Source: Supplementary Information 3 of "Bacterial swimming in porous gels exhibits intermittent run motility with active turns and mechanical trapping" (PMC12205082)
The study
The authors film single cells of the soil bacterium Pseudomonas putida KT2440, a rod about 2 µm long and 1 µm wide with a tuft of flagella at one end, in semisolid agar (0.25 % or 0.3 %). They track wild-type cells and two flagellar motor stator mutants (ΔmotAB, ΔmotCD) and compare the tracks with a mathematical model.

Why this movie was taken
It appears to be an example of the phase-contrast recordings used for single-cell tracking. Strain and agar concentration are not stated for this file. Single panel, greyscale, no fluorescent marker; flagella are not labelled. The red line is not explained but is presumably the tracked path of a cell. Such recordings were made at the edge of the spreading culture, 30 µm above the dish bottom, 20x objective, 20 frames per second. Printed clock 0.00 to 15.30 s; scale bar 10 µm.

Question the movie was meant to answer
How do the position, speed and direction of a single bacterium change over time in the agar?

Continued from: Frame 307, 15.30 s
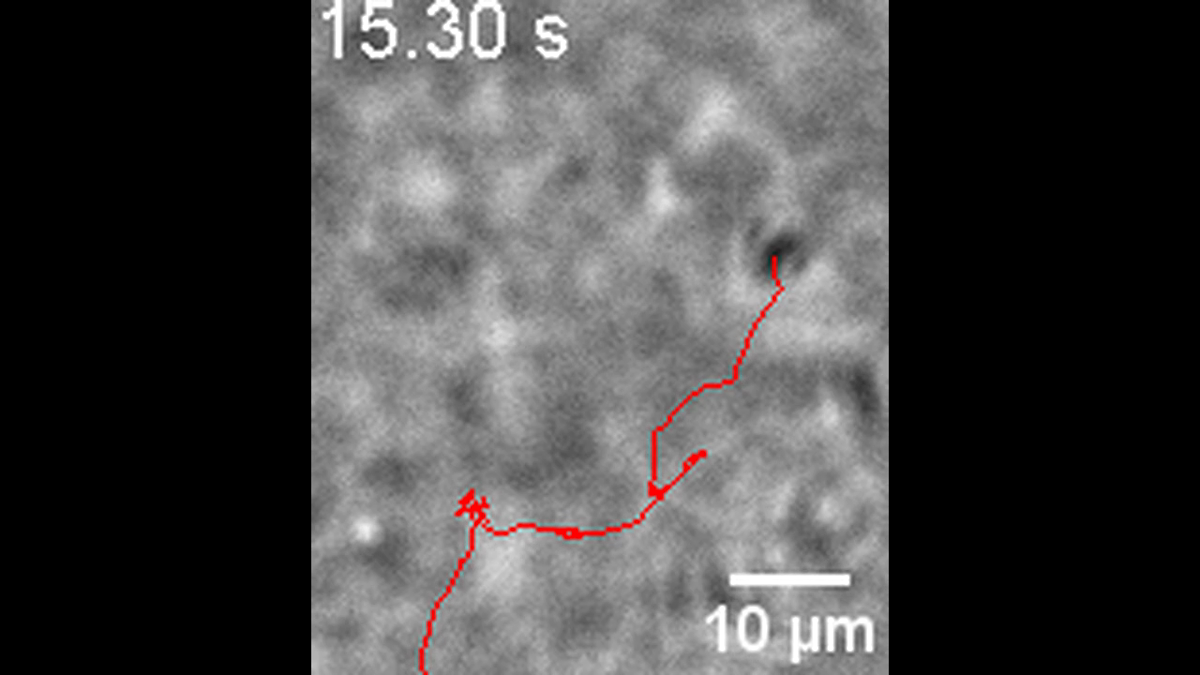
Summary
*Pseudomonas putida* swims through agar by alternating fast runs, driven by its polar flagella, with stalls that probably occur in tight pores. The first cell made a short hop by 0.25 s, stayed trapped while reorienting until about 5.5 s, then ran 21 µm forward by 6.00 s. At 8.85 s it backed out of the next dead end, entered a side branch and stalled again by 9.55 s. It tipped and hopped onward at 11.05-11.15 s, then backed out at 12.70 s and ran until it tipped near 13.40 s and swam out of focus.

A second, longer cell entered by 6.75 s, was held from about 7.7 s, and worked along a passage in short steps before running at 11.0-11.5 s. It shot back about 4 µm at 12.40-12.60 s, reoriented while held, and ran forward by a new route from 14.35 s, fading near 15.3 s. Flagellar reversal probably frees cells from dead ends, while pores seem to steer them. Neither flagella nor pores were resolved.

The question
The movie answers this partly. Position is clear while a cell stays in focus: it changes in bursts separated by stalls lasting up to several seconds. Speed switches between near zero and about 10-65 µm/s, often within 0.1 s. Direction changes along curved runs, by turning while trapped (up to about 60° in 0.1 s), or by backing out. The forked track at 9.65 s shows the first cell's retreat and branching; the tracks at 11.80 and 15.30 s show the second cell's dead end, short retreat and new route.

Motion through depth is lost, so speeds are minimum estimates. Two cells of unstated strain and agar concentration cannot give typical values, show stator effects or separate motor pauses from trapping.

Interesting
Short retreats open new routes. The second cell backed up under 5 µm before passing its dead end, and the first left its old path after about 12 µm. Both retreats were as fast as forward runs. Reversal may let cells sample neighbouring pores without turning end for end. I am fairly confident of the retreats, less of reversal as the cause. Fluorescently labelled flagella and smooth-swimming mutants would test this.

Trapped cells may keep their motors running. The second cell shifted 2-3 µm back and forth at 9.45-9.65 s, then moved off, and later rocked by about 20° between frames; the first pivoted 35-60° within 0.1 s. All are too fast for free Brownian motion. I am fairly confident that these motions are driven, but rotation, reversals and gel recoil remain possible. In agar, trapped *P. aeruginosa* swing their flagellum through neighbouring pores while the body stays confined (PMC13188907). Immotile cells with paralysed flagella would test recoil and Brownian motion; faster imaging of labelled flagella would test reversals.

One cell's speed varied widely: the second cell entered at about 20 µm/s between checks and later exceeded 40. Swimming mode or pore width could explain this; confidence in either is low. Imaging labelled flagella in three dimensions, in gel and in liquid, would separate them.

